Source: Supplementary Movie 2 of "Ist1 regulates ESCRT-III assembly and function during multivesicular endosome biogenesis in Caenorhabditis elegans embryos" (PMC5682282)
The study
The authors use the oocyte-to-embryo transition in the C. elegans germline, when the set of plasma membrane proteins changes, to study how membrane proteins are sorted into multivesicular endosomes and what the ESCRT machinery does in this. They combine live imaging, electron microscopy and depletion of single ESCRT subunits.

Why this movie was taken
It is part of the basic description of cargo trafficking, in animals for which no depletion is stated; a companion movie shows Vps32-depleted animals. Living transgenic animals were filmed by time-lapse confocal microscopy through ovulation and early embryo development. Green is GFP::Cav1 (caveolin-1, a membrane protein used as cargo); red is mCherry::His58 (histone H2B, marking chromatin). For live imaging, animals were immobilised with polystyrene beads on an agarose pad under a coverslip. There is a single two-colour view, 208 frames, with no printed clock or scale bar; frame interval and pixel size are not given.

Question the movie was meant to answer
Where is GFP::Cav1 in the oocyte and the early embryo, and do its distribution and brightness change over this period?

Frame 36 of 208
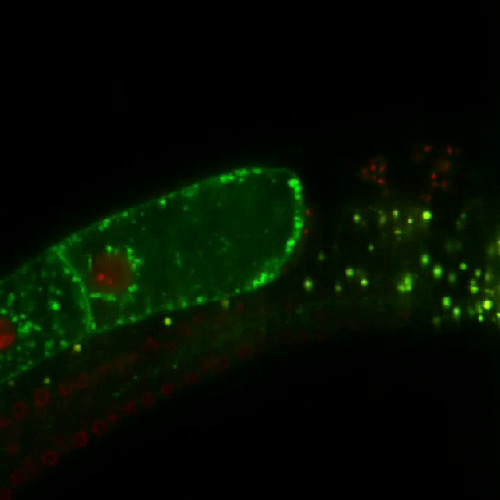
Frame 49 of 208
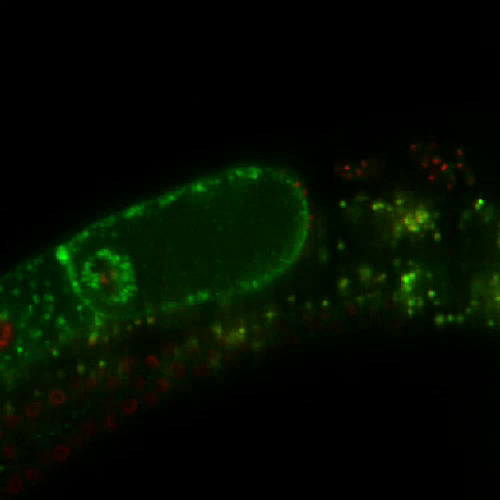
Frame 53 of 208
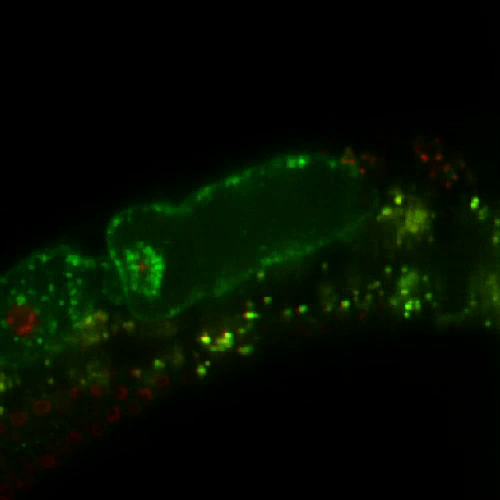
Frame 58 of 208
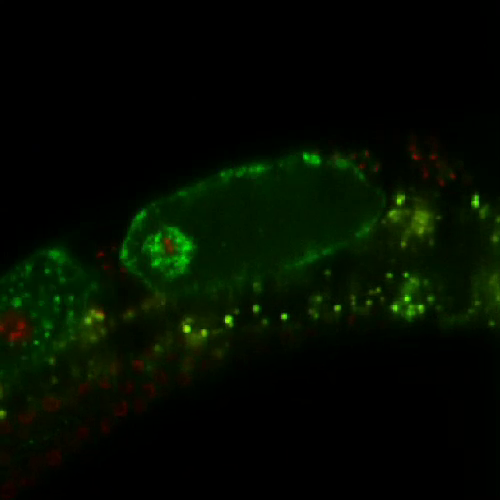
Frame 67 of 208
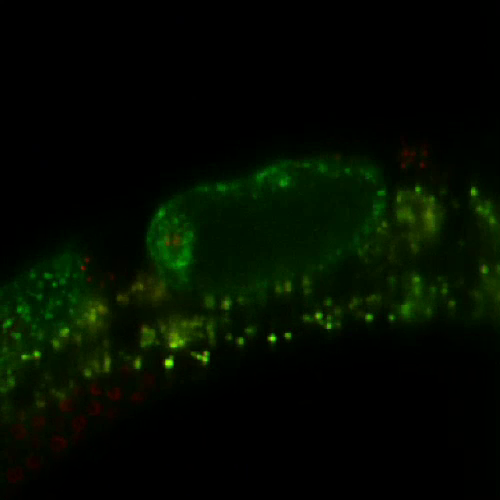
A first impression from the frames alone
Cav1 bodies form a shell around the chromosomes at envelope breakdown. Seen: Cav1 bodies gather beside the nucleus, form a ring as nucleoplasmic histone fades (42-49), then pack into a ball around compact chromatin (53-60) that travels with it through ovulation. The rest of the interior is nearly empty. Known: an acentrosomal meiotic spindle assembles at this stage, and ER surrounds it. Inference: microtubules or an ER envelope capture one Cav1 pool near the spindle, perhaps to supply membrane at the polar-body site. A passive cause, with organelles filling space freed by the nucleus, is also possible, although it does not explain the dense packing.

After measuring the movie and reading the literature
Cargo vesicles shell egg chromosomes, then scatter
In the one worm egg filmed through this stage, caveolin-carrying membranes gathered at the rear of the nucleus, closed into a ring as the nucleus broke down, tightened around the chromosomes and travelled with them through ovulation, while a second caveolin pool stayed under the cell surface.

Not tested: the cause. The movie has no ER, microtubule or granule-content marker and no perturbation, and it follows 1 oocyte through nuclear envelope breakdown. Neither other movie opened contains GFP::Cav1 at this stage.

As a C. elegans oocyte matures, its nucleus moves away from the spermatheca, its envelope breaks down and a spindle assembles as the egg is ovulated. Cortical granules, the reported site of transgenic GFP::Cav1, must meanwhile reach the surface.

The shell is seen in 1 of 1 oocyte. Cav1 bodies collect beside the nucleus before frame 36, mostly on its trailing side (0.89-0.97 of local signal, frames 16-30). As histone fades they become a ring. The ring tightens, unevenly, from 25-29 px to about 15 px, with a core at 0.40-0.60 of peak brightness at frames 48-60. Excess signal there is 46-78 units, against at most 4.1 in 200 other interior discs. A second pool stays cortical. The ball moves with the chromatin and loosens at 64-69; scattered bodies follow. Chromatin leaves focus then, so dispersal is not cleanly timed and bodies were not tracked.

Capture by the spindle is neither shown nor excluded. In-plane signal rises 1.9-2.6 fold from its minimum at breakdown, but only 1.2-1.3 fold over frames 10-15; shrinkage of an attached shell alone would give about 1.7 fold. Against free filling, the core stays darker at 48-60, though it brightens at 46 and 64-66. ER is known to wrap this spindle and to exclude yolk, mitochondria and lipid droplets, and cortical granules associate with ER. The simplest inference is a perinuclear granule or ER pool carried inward with that envelope. Against it, perinuclear signal fell before it rose, and published granules are described as cortically displaced at breakdown. Delivery to the polar-body site is unsupported.

Rme2 shows no ring in one ovulation, without a chromatin marker: a weak negative. Endogenous CAV-1 lacks obvious vesicle enrichment in oocytes, so the claim covers the transgenic marker only.

Fig. 1g shows the ring at envelope disassembly, in what looks like this same frame, and not the compact ball. Text, supplement and review passages do not discuss it; Fig. S1A images and Figs 2-6 were not viewed. The nearest opened study follows cortical granules and does not describe a chromosome shell in the passages read. The original Cav1 papers could not be read. I rank this as a clear single case of organelles surrounding a spindle, probably expected.

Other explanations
Overlapping, each untested for mechanism in the one oocyte.
1. GFP::Cav1 in ER/envelope membrane rather than granules (about 30%, overlaps with best). For: nearly continuous ring at 47-50; falling diffuse signal. Against: punctate at 11-44 and 70-83, grainy at 53-60. Compression prevents a decision.
2. Active microtubule or motor capture as main cause (about 25%). For: dense packing, gain above geometry from the minimum, trailing-side cap. Against: pool exists before breakdown; gain over frames 10-15 is small. Deciding test (depletion) cannot be run.
3. Kinesin-1 central ball (about 7%). Against: yolk packs centrally with the spindle outside it; here the ball contains chromatin at one end and the cell centre lacks Cav1 bodies.
4. Passive filling by any organelle (about 10%). For: the core does brighten (0.73 of peak at 46; 0.72-0.85 at 64-66). Against: core 0.40-0.60 at 48-60; three other organelles are published as excluded.
5. Transgene effect on which membranes carry Cav1. Endogenous CAV-1::GFP shows no obvious vesicle enrichment in oocytes (PMC7520124). This meets part of the first reader's refutation condition in spirit, though that paper does not report on the shell stage itself in the text; the claim is therefore about GFP::Cav1-marked membranes only.
6. Focus, gain or bleaching artefact (under 3% for 36-60). Focus does affect 66-72.

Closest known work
Nearest opened: PMC13245919 (J Cell Sci 2026). Cortical granules (CPG-2) and ER move cortically during nuclear migration, cluster with linear elements around breakdown, then stream and fuse in anaphase I. Same stage and probable compartment. Left as new: a second, chromosome-surrounding pool, one-sided before breakdown; its Fig. S3 was not viewed and may show it.
- PMC11222656 (opened): ER envelope around the meiotic spindle, other organelles excluded. Same geometry; no Cav1 or cortical granules in passages read.
- PMC13692239 (opened): kinesin-1 packs yolk organelles centrally, spindle outward; kca-1(RNAi) mislocalises cortical granules.
- PMC7520124 (opened): endogenous CAV-1::GFP mainly at plasma membrane; no obvious vesicle enrichment in oocytes.
- PMC10760073 (opened): CAV-1::GFP and CPG-2 granules with separase.
- PMC12495482 (abstract only): fenestrated ER envelops the spindle through metaphase I.
- PMC12077383 (Aquino 2025): not in the open collection. Sato 2006 and Bembenek 2007 were not found and not read; either may already describe the shell.

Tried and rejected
Chance clustering (interior discs); gain or bleaching (stable image mean); central yolk ball (wrong position); repeat in Movie 3 (stage not filmed). The small-disc rise (r<26, 29.8 at frame 42 to 119.9 at 56) was not used as evidence of recruitment because an inward-moving ring inflates it. Automatic nuclear radius at 38-40 (10-14 px) failed as histone faded. First crop missed the nucleus. Frames were not converted to minutes because Fig. 1g times do not scale linearly with frames. Cargo specificity from Rme2 was dropped as a claim: the comparison is too weak.

